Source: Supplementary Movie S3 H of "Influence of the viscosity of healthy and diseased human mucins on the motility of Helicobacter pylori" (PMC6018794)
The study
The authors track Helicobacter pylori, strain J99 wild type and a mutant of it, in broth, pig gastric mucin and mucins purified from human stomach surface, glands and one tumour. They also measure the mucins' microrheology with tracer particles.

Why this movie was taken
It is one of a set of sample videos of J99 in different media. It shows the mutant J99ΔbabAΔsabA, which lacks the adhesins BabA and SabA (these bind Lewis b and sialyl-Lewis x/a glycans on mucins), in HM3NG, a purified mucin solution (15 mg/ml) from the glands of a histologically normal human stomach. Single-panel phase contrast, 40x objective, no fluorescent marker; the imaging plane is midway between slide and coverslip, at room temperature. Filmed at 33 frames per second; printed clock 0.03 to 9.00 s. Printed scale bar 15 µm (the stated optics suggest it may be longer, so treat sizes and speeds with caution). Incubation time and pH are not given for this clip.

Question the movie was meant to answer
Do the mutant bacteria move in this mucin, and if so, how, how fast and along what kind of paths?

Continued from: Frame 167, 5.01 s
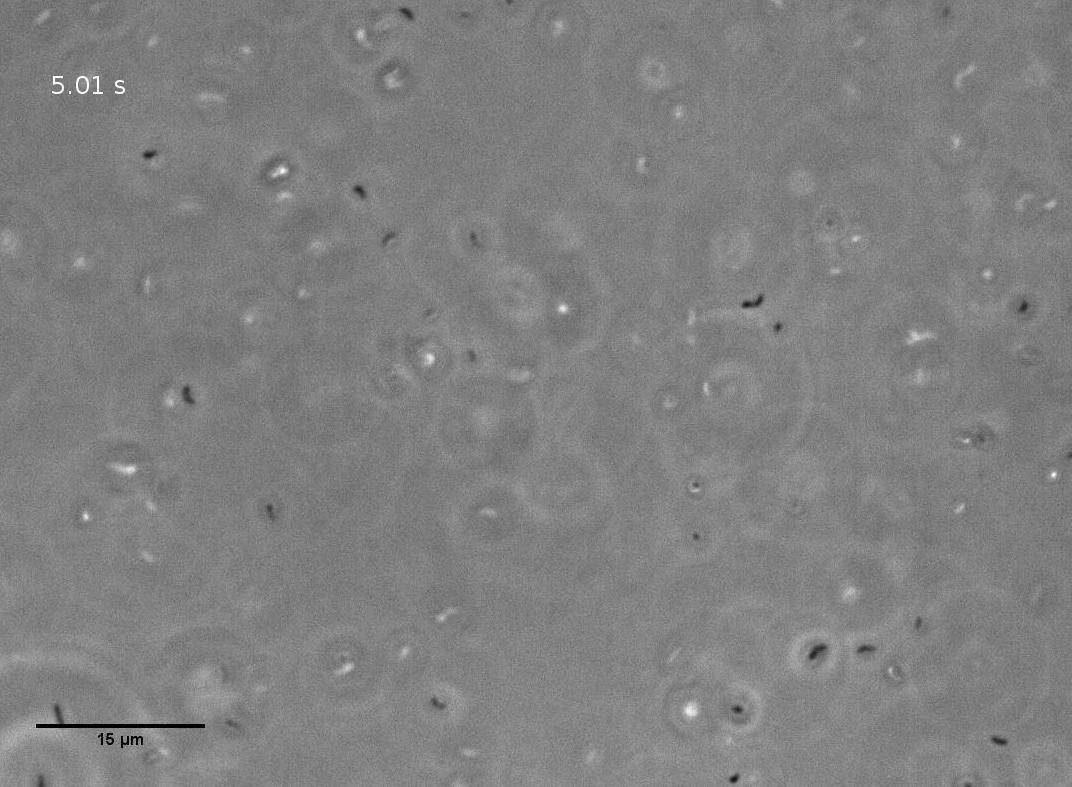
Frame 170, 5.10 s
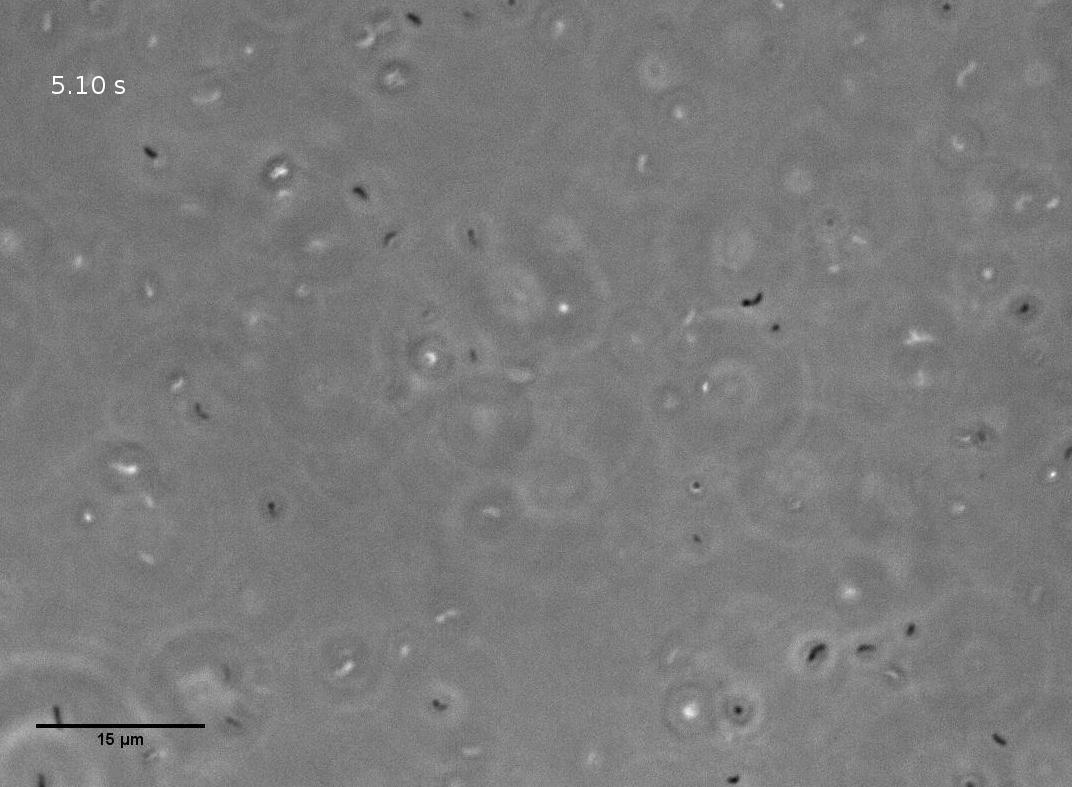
Two mutants swim past each other at close range in the gland mucin without visibly sticking or being deflected. The dark rod on the left covers about 1.8 µm in 0.09 s (roughly 20 µm/s by the printed scale), while the bright, out-of-focus cell beside it makes about 18 µm/s on a nearly opposite heading. They are probably at different depths, so this need not have been contact.

The dark rod's curved body swings between upright and oblique from frame to frame as it advances. This fits a helical or curved body counter-rotating against its flagella, as is known for *H. pylori*. At 33 frames per second that rotation is probably undersampled, so I would not read a frequency from it.

At lower right, a rod moves at about 10 µm/s toward a nearly stationary neighbour, changing from almost end-on to lengthwise. No reversal is visible, and most other cells, including the joined pair, only jiggle or turn slightly.

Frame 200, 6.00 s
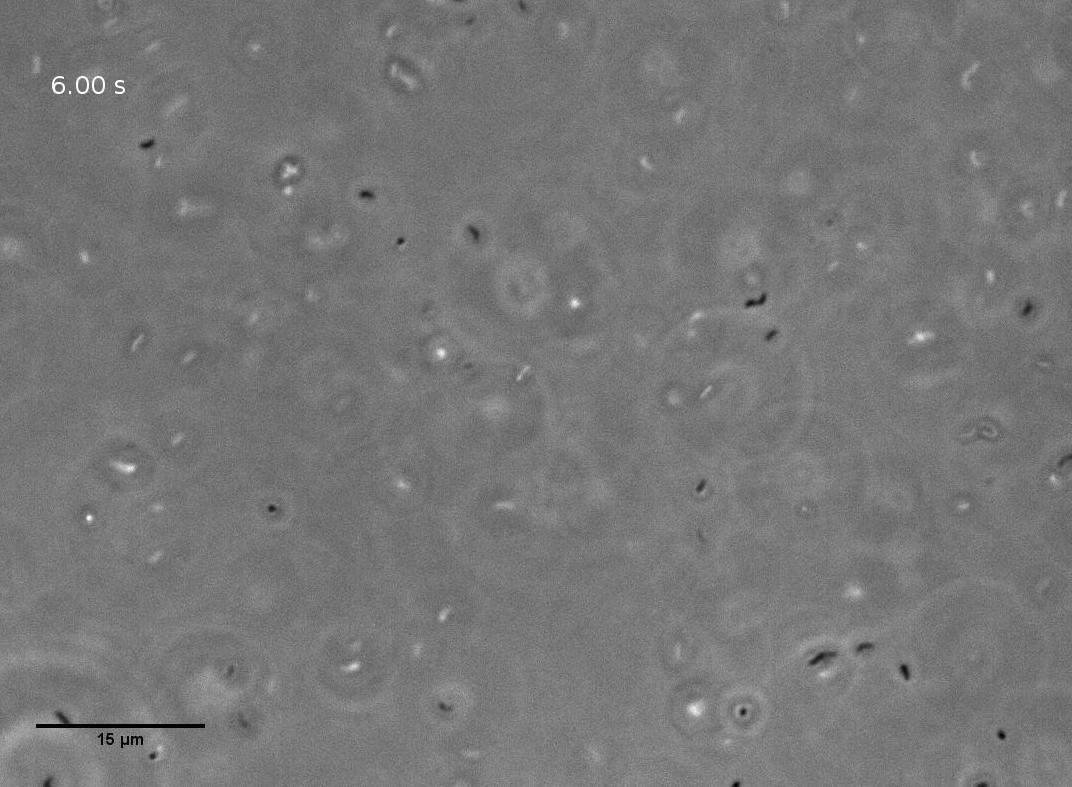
The mutants keep their thrust after close encounters in this gland mucin. The two cells that passed at the left separate on nearly opposite headings at about 17 µm/s each. One goes from dark to bright as it changes depth; the other goes from bright to dark and back, covering about 15 µm in 0.9 s on a slightly weaving path without visible reversal, so it probably crossed the focal plane.

Another rod swims up to the joined pair at about 17–19 µm/s, is hidden against it for only about 0.1 s, and emerges on the far side turned from dark to bright, still travelling at roughly 13 µm/s in projection. It has probably passed the pair at a different depth; the pair stays put.

At lower right, the approaching rod does not stop at its neighbour. Near 5.4 s it turns from dark to bright, swings onto a new heading and swims at about 11 µm/s beneath a second stationary rod toward the largest dark cell, while the neighbour comes into focus and barely moves. The swing could be a turn or a change of depth.

Slower mutants at the top and left edge keep a steady 5 µm/s, so the spread in speed persists. Several stationary rods tip end-on or swivel, consistent with thermal turning, so they are not rigidly caged.

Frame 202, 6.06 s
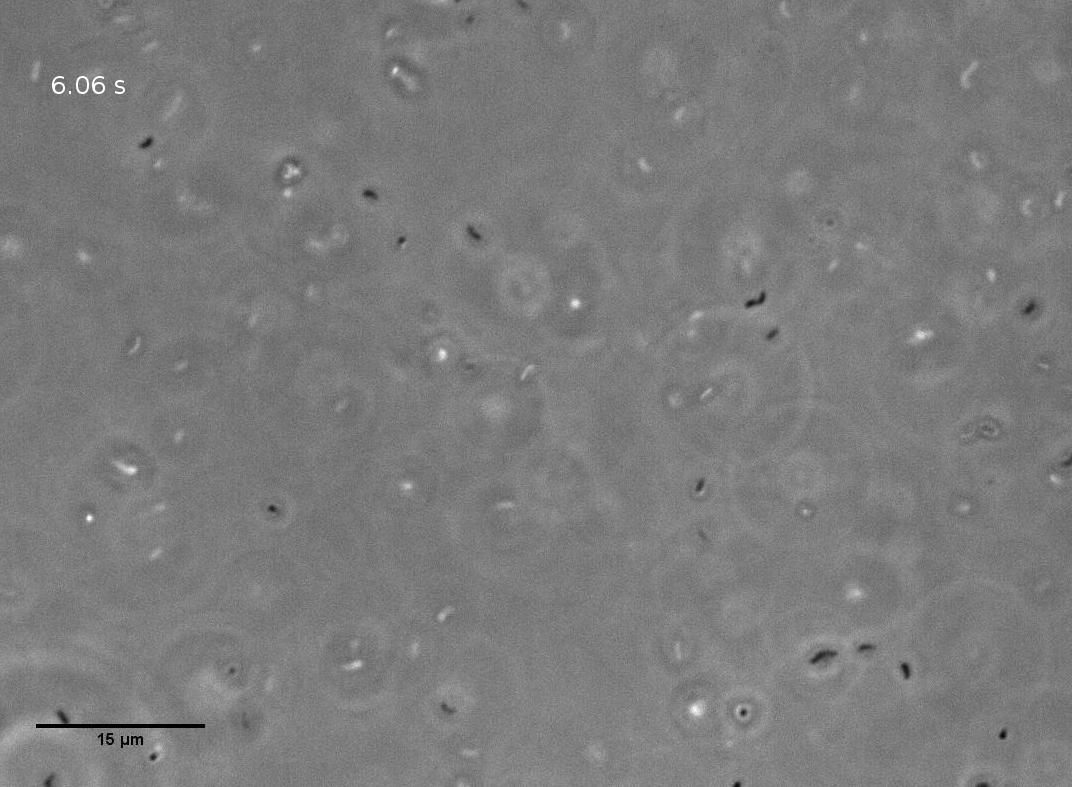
The swimming mutants simply continue their runs, and 0.06 s is too short to show a new stop or reversal. The fast rod at the left, one of the two that had passed each other, moves about 1 µm in two similar steps on its earlier heading as it dims, roughly 17 µm/s by the printed scale. Its thrust thus persists while it probably leaves the focal plane.

A bright cell farther toward the middle advances about 0.5 µm, near 8 µm/s, on a different heading. That step is only just above the jiggle of its neighbours, so slow swimming is likely but not certain.

Two rods change from straight to gently curved, consistent with a helical or curved body rolling about its long axis, though tilting would look similar. A bright, branched-looking object at upper left, perhaps overlapping cells, fades quickly with little lateral travel, suggesting tipping or movement through depth. The joined pair and most others stay put.

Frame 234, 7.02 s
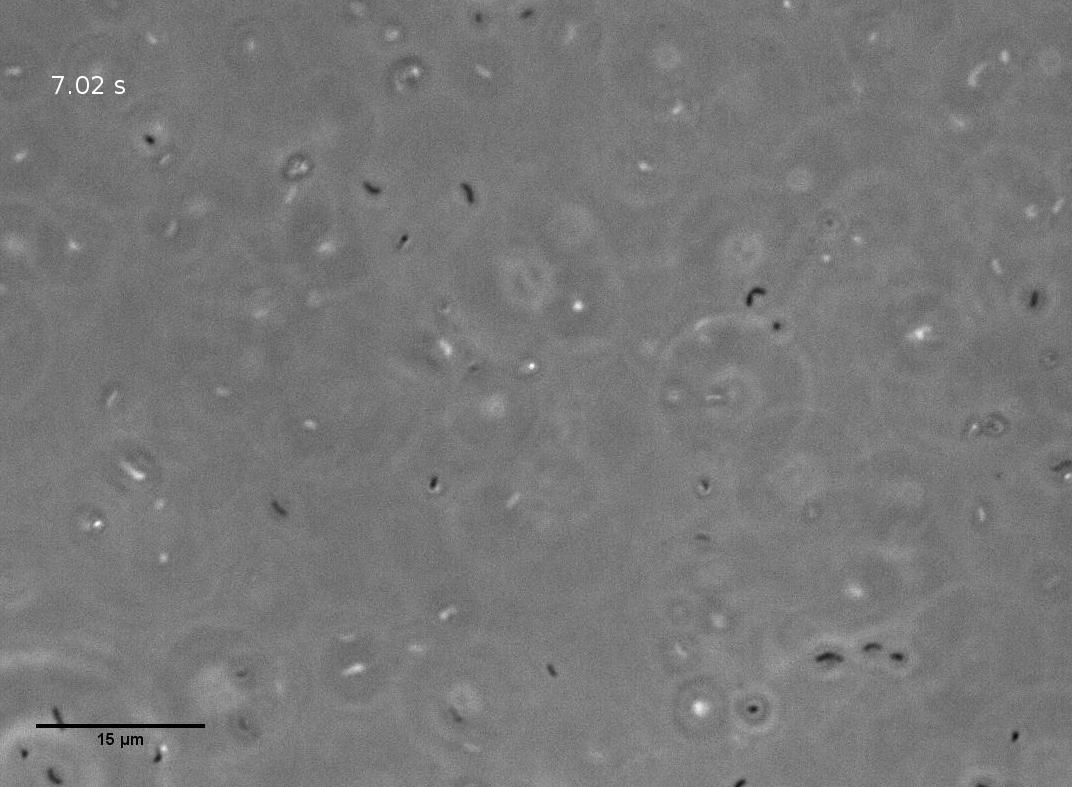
One of the fast mutants reverses while moving through depth. The cell at the left that had passed a neighbour slows in projection from about 17 µm/s and spreads into a large blurred disc by about 6.3 s. It then comes back along nearly the same path at about 8 µm/s, sharpening as it returns. The mirror-like loss and recovery of focus in one isolated cell fits a switch in motor rotation, and the slower return could be the slower swimming mode or more travel in depth.

Other mutants swim at very different paces. Below centre, a bright, defocused rod covers about 8 µm in the last 0.63 s, roughly 13 µm/s by the printed scale, ending dark and sharp. Its path bends gently without stopping or reversing, so it is probably under continuous flagellar thrust, angling through the focal plane. Another cell also turns from bright to dark but shifts only 2–3 µm sideways in 0.96 s, so slow swimming mostly in depth is likely.

Farther down the left side, a rod runs at about 17 µm/s until it is lost near a stationary cell, while one just behind it makes about 5 µm/s. In the upper middle, a curved rod gains 3.5 µm at a steady 4 µm/s, so weak thrust fits better than diffusion.

The joined pair bends into a hook without travelling; the rod below it tips end-on.

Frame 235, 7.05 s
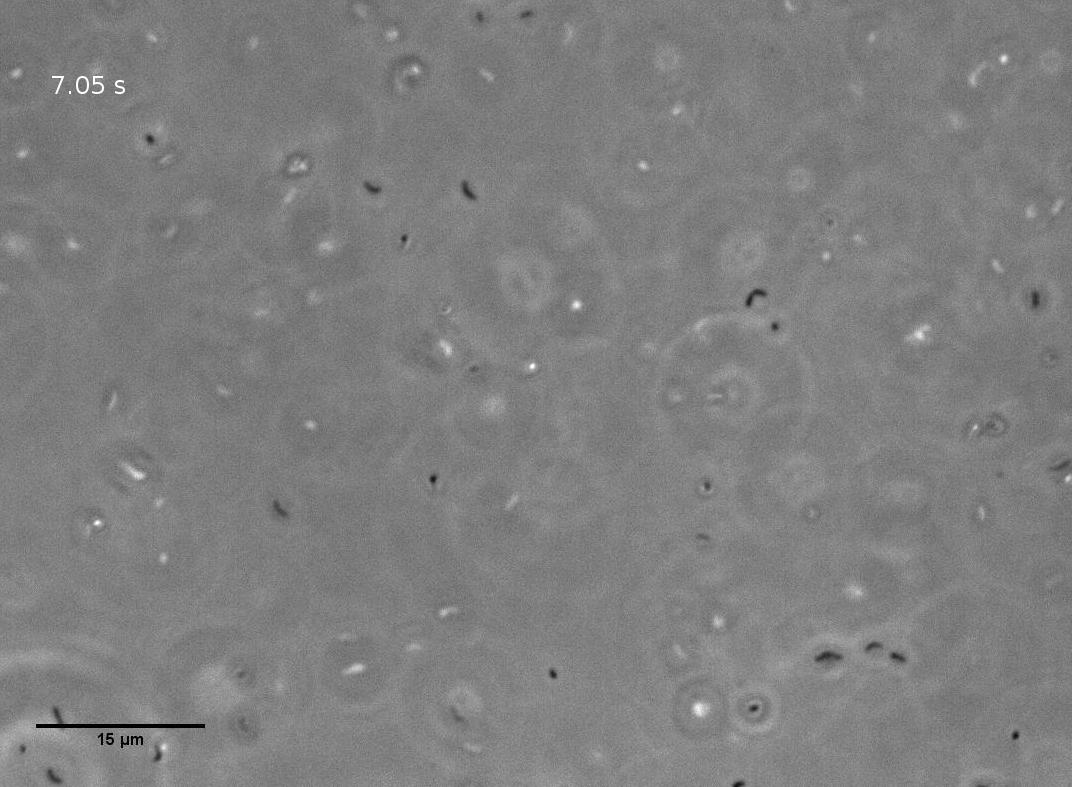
Over a single 0.03 s step, the mutants show changes in body orientation more than travel. Even a cell swimming at 20 µm/s would move only about 0.6 µm by the printed scale, so this interval cannot reveal a new run, stop or reversal.

The sharp rod below centre shortens to a nearly round spot while shifting about 0.3 µm. Another, left of centre, also rounds up and shifts about 0.5 µm. Both have probably tipped toward end-on, so part of each shift may come from the tilt itself. At lower right, one cell of the row of three lengthens as a rod farther along rounds up. For a short rod in a viscous medium, such quick changes are probably large for thermal turning alone, and body wobble or rolling driven by the flagella could add to them, but one step cannot separate these.

The curved rod in the upper middle changes outline slightly, which fits rolling. The joined pair stays hooked, and most others barely move.

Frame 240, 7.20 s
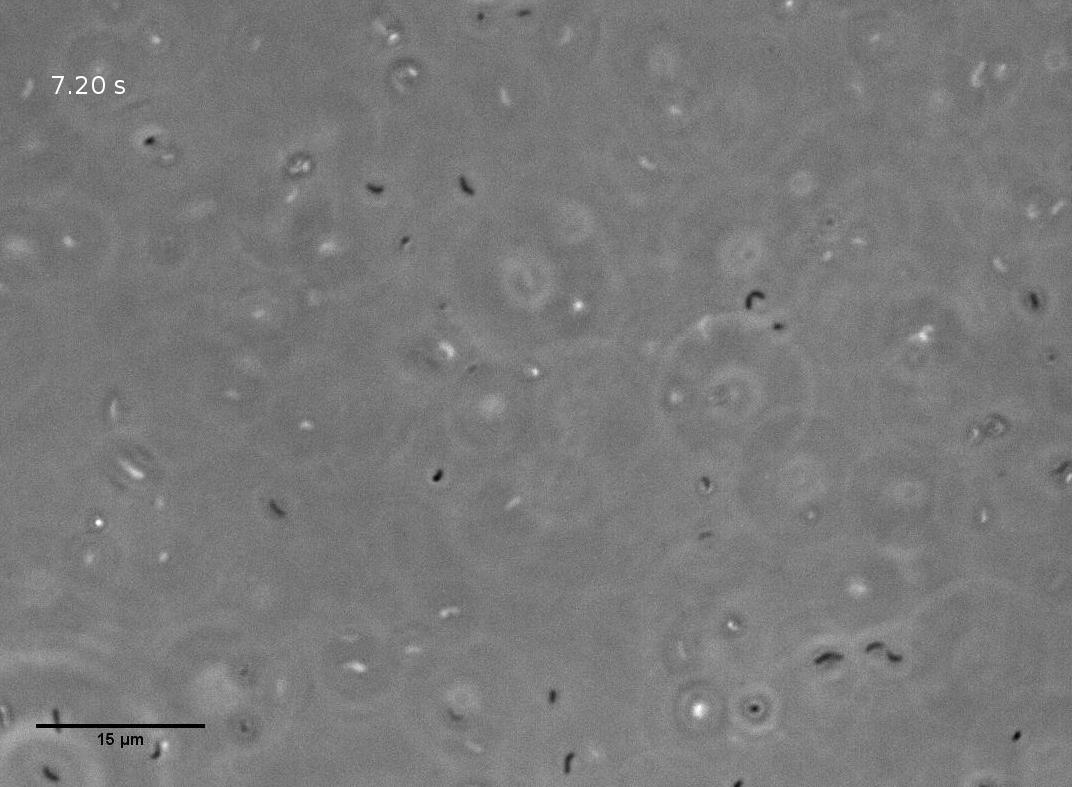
The mutants keep swimming through the gland mucin, and the rod below centre now shows propulsion and body motion together. It advances about 2 µm in 0.15 s, roughly 14 µm/s by the printed scale and close to its earlier pace, while its outline alternates between short and long. The rounding I read at 7.05 s as tipping end-on therefore looks more like one phase of a repeated wobble or roll, probably the curved body counter-rotating against its flagella; these few frames cannot give its frequency.

A second rod enters from the lower edge at about 20 µm/s, heading almost straight toward the first, so flow cannot carry both. At upper middle, a bright, defocused rod makes about 18 µm/s on another heading. Near the row of three, a cell sharpens while shifting steadily at about 9 µm/s, so it is probably swimming obliquely through depth.

I see no reversal. The row and the hooked pair only flex or turn in place.

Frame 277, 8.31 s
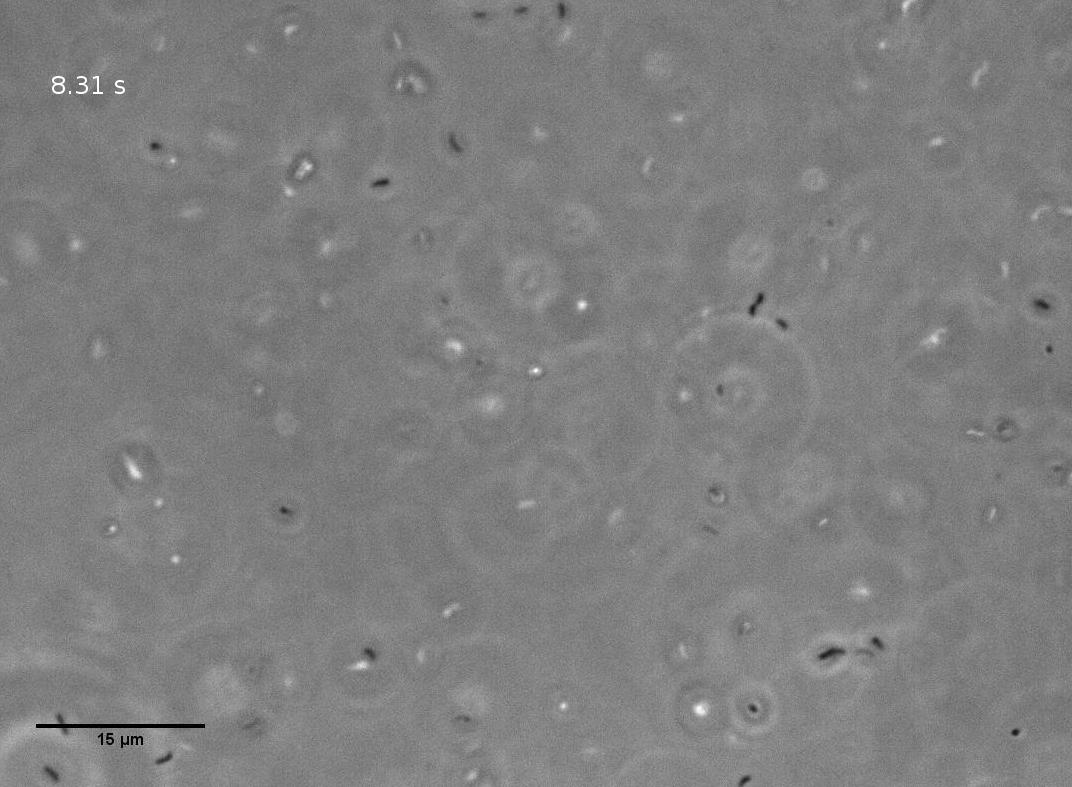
Two mutants reverse in this gland mucin while others keep running. The rod below centre turns back at about 7.2 s, retraces about 2 µm at roughly 9 µm/s by the printed scale, and makes almost no headway for half a second. It then resumes its first heading at 7–10 µm/s, turning from dark to bright as it leaves focus. This is probably two switches in motor rotation with a pause between them, although a local obstacle could help explain the stall.

The rod coming toward it does not stop. It crosses the focal plane, passes about 2–3 µm to one side and continues nearly straight at about 20 µm/s, so the encounter leaves its thrust unchanged.

Near the row of three, a cell advancing at about 8 µm/s goes from bright to dark, turns at about 7.4 s and goes back along much of its path, becoming bright again. It has probably crossed the focal plane and returned, another reversal.

A rod at upper left comes into focus dark, then leaves it bright, covering about 9 µm in 0.93 s on a gently bending path without reversing. Its projected speed rises from roughly 8 to 13 µm/s, perhaps as its heading levels out. A slower cell left of centre and the curved rod in the upper middle make only 3–4 µm/s.

The hooked pair opens into a nearly straight, constricted rod, as a late-dividing cell would; most others just turn.

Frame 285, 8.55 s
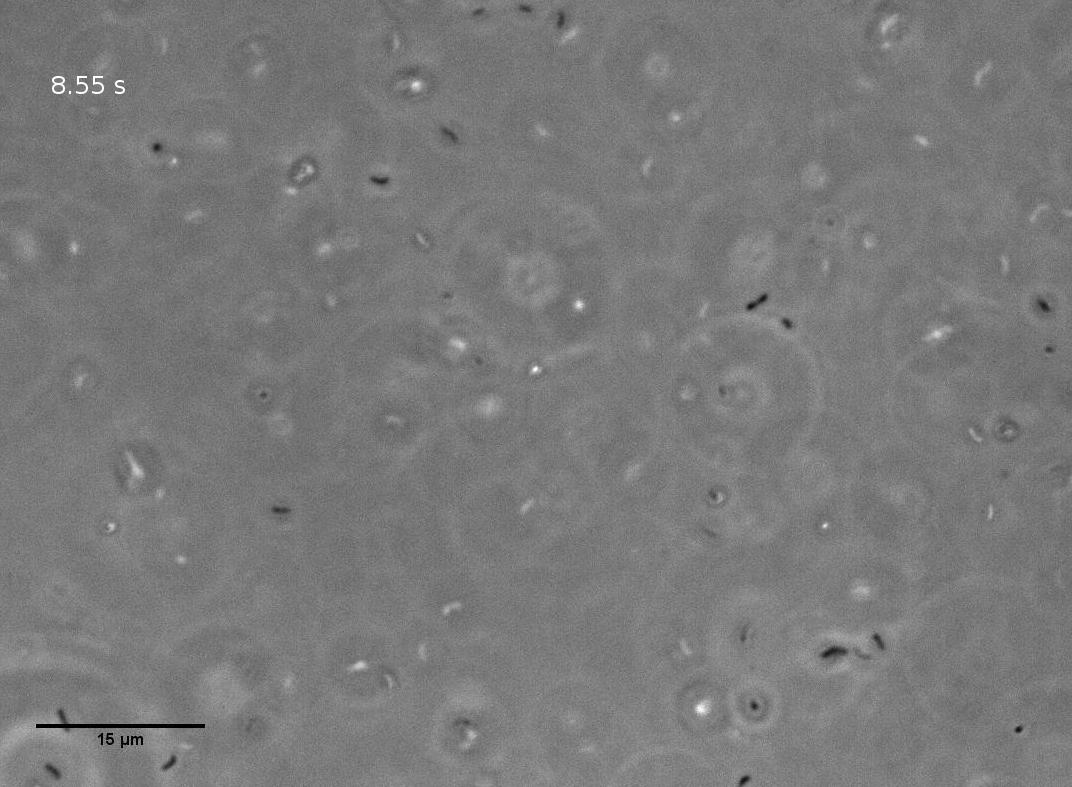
The swimming mutants hold their pace as they pass neighbours and change depth. Near the lower left, a dark rod slides away from a stationary bright cell, covering about 3 µm in 0.24 s (roughly 13 µm/s by the printed scale) without visibly sticking. Its outline rounds up and lengthens again before it blurs, so it is probably wobbling or rolling while leaving the focal plane. They may have been at different depths, so contact is unproven.

At the left, a bright cell, probably the earlier dark-to-bright swimmer, keeps about 13 µm/s. Its earlier rise in speed therefore persists. Nearby, another cell turns from a bright to a dark spot with only about 0.6 µm of sideways shift, consistent with tilting or movement mostly through depth.

The curved upper-middle rod still makes 3–4 µm/s. The constricted pair bends, then straightens at a new angle. That fits a flexible junction, but a rigid bent pair turning in depth would project the same way. Several stationary rods turn in place. I see no clear reversal.

